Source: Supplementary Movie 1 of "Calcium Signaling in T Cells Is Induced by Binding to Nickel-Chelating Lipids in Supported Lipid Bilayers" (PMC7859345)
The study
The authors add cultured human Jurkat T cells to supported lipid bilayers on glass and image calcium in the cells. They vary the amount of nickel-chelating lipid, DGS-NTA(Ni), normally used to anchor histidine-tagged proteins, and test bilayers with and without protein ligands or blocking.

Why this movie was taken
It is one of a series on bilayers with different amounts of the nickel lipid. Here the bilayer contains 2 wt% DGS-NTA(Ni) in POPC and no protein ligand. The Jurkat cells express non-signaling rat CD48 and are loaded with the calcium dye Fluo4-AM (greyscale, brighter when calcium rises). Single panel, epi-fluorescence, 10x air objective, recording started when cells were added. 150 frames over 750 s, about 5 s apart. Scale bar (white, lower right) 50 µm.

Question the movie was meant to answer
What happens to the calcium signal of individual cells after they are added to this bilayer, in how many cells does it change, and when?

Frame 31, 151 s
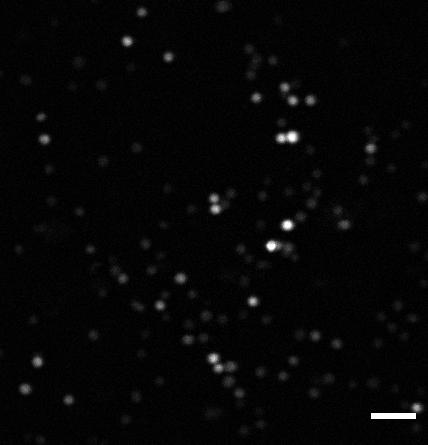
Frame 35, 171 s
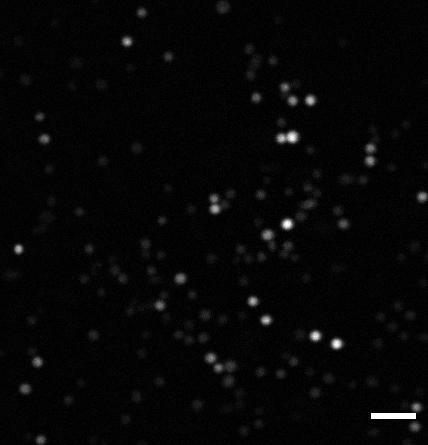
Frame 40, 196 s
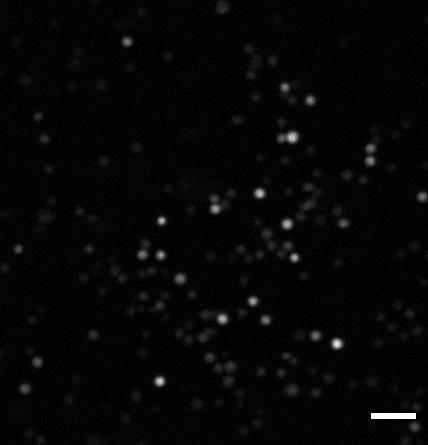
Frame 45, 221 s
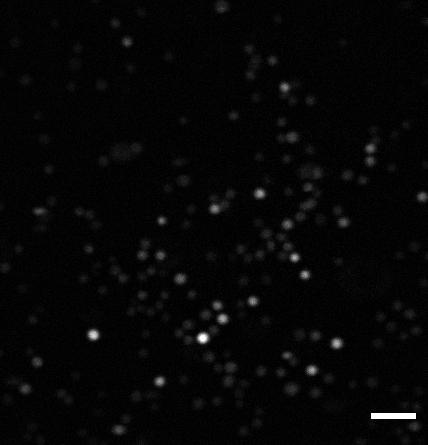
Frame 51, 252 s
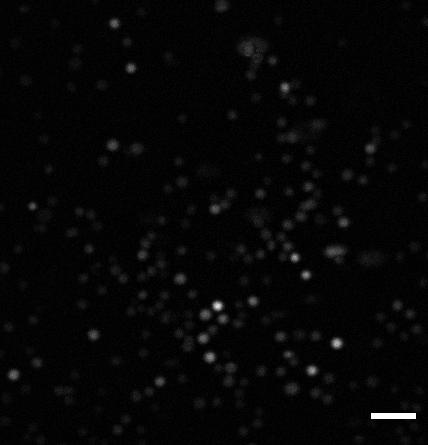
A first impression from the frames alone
A local trio of Jurkat cells switches on almost together and decays together. Seen in frames: none of the three is bright at 171 s. All three are up by 176 s (note 6), similarly bright at 191-196 s and fading by 221-232 s. In an otherwise asynchronous population, this is near-synchrony over tens of micrometres without all three being in direct contact. Two of the three are hard to make out at 171 s in the contact sheets, so they may have landed together. Inference: a shared landing time with a fixed contact-to-calcium delay, a pulse of diffusible ATP, or a local property of the bilayer could each produce this. The first would give a real latency clock that the scattered onsets hide. Chance remains possible because about 100-200 s is the busiest period.

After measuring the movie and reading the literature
Three neighbouring T cells, no sign of coordination
Two of three neighbouring T cells switched on calcium within the same 5 seconds and the third followed 15 seconds later, but they had landed over about 65 seconds, did not all fade together, and such a trio turns up in about 19 to 45 percent of time-shuffled versions of the movie.

What decides this case is whether the trio is unusual, and that cannot be tested by perturbation here: there is no apyrase arm and frames are 5 s apart. What follows rests on traces and shuffles.

The cells and their rises are real. A and B, about 38 µm apart, jump 3.5- and 6-fold between 171 and 176 s. C is still dim then and jumps at 191 s. So 2 of 3 are synchronous. Nor do all three fade together: A and B fall to half in 35-40 s, whereas C falls faster and peaks twice more while they return to baseline. Repeat peaks like these are already plotted in the paper's Supplementary Figure 2.

The shared landing clock fails on sight. B drifts in at about 90 s, A at about 128 s and C at about 156 s, giving delays of roughly 85, 45 and 35 s. The paper itself plots scattered delays on these bilayers.

A local pulse or bilayer patch should recruit neighbours. Of 8 tracked cells within 55 µm, 2 rise (A and B) and 6 do not, including one touching C. Refractory cells could hide a response, so this weakens the idea without closing it. T cells can release ATP when stimulated, but nothing here shows that they did.

Over all 149 onsets there is strong apparent clustering. Much of it comes from cells arriving already bright: 24 of 32 onsets without an earlier dim cell had a bright spot close by just before. Among 117 resident onsets the excess disappears: 13 pairs against 12.0, and a trio like this one appears in 19-45% of shuffles depending on the subset. Four injected trios are detected at p = 0.01 or better; within 100-200 s alone power is weaker and the trio's p is 0.065-0.123. A single coupled pair would escape notice.

Elsewhere, the matched test finds no trio excess in Videos 2 or 3, and Video 9 has too few events. Video 4, on antibody-coated glass, gives p = 0.11 at 41 px and 0.020 at 45 px, uncorrected and not checked by eye. Video 2 has a mild pair excess (p about 0.05). Video 3's two tightest trios are not trios when viewed.

I conclude that independent onsets are enough to explain this trio, at about 85%. The claim covers this event and resident cells in this movie. Whether T cells on bilayers ever trigger one another is left open.

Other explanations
(a) Shared landing time with a fixed contact-to-calcium delay: contradicted. Appearances at frames 19, 27 and 32 span about 65 s and delays differ more than twofold. <2%.
(b) Local diffusible pulse such as ATP: for, A and B coincide after different landing times; T cells are reported to release ATP on receptor ligation or mechanical stimulus. Against, 6 of 8 neighbours stay flat, including one touching C and one near B; C, nearer to B than A is, lags 15 s; no pair or trio excess in this movie. Untested: no apyrase arm, and non-responders may be refractory. About 9%.
(c) Nickel-rich bilayer patch: the bilayer is not imaged, so untested; it predicts similar delays and responding neighbours, neither seen. About 3%.
(d) Imaging artefact: A and B rise 3.5- and 6-fold in one frame while adjacent dim cells stay level. <1%.

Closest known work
PMC7859345 (opened; nearest): same experiment; scattered delays and repeat peaks already plotted; it has no spatial test. What is left as new is only a negative test of local coordination in its movies.
PMC7550529 (opened by keyword): review; T-cell receptor ligation and mechanical stimuli raise ATP release, acting autocrinely and open to paracrine interference. Same: a conceivable mechanism for a local pulse. Differs: no Jurkat cells settling on bilayers and no local synchrony in the passages read.
PMC7820804 (listing only, not opened): T-cell calcium on soft and glass-supported bilayers; the listing mentions no local synchrony.
Five searches listed no report of local synchrony among T cells on bilayers; title and abstract search only.

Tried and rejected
1. Shuffle on all 149 detected onsets: strong clustering (pairs within 3 frames and 40 px 50 versus 27, p = 0.002; trios 32 versus 3.2). This goes against my reading as it stands. Of 32 onsets with no earlier dim cell, 24 had a bright spot within 20 px in the two preceding frames, which fits bright cells drifting or rolling in; 8 of 32 did not. Keeping the 117 resident onsets removes the excess. The filter also discards any cell that truly fires on landing, so coordination among those is untested.
2. Latency shuffle: 8 versus 8.5 pairs without smear frames. It leaves cells present at frame 1 unpermuted, so its trio column on the full set is uninformative.
3. A 40 px radius just missed this trio; rerun at 41 and 45 px.
4. Video 3, tight radius (20 px, 1 frame): 2 trios, p = 0.002. Viewed: 2 of 2 fail as trios, one being two touching cells plus a blurred bright arrival, the other one bright moving cell. Two touching cells firing one frame apart in a check are real but a pair.
5. Video 2's single trio looks like three real cells; p = 0.06 at 40 px and 1 frame, 0.33 in the matched test.
6. Video 4 at 45 px p = 0.020 (trios), 0.050 and 0.040 (pairs); at 41 px 0.11-0.21. Sensitive to radius, not viewed.
7. A check returned no output and was rewritten. Automated landing times follow the nearest dim spot and can be wrong; the three focal cells were checked by eye.

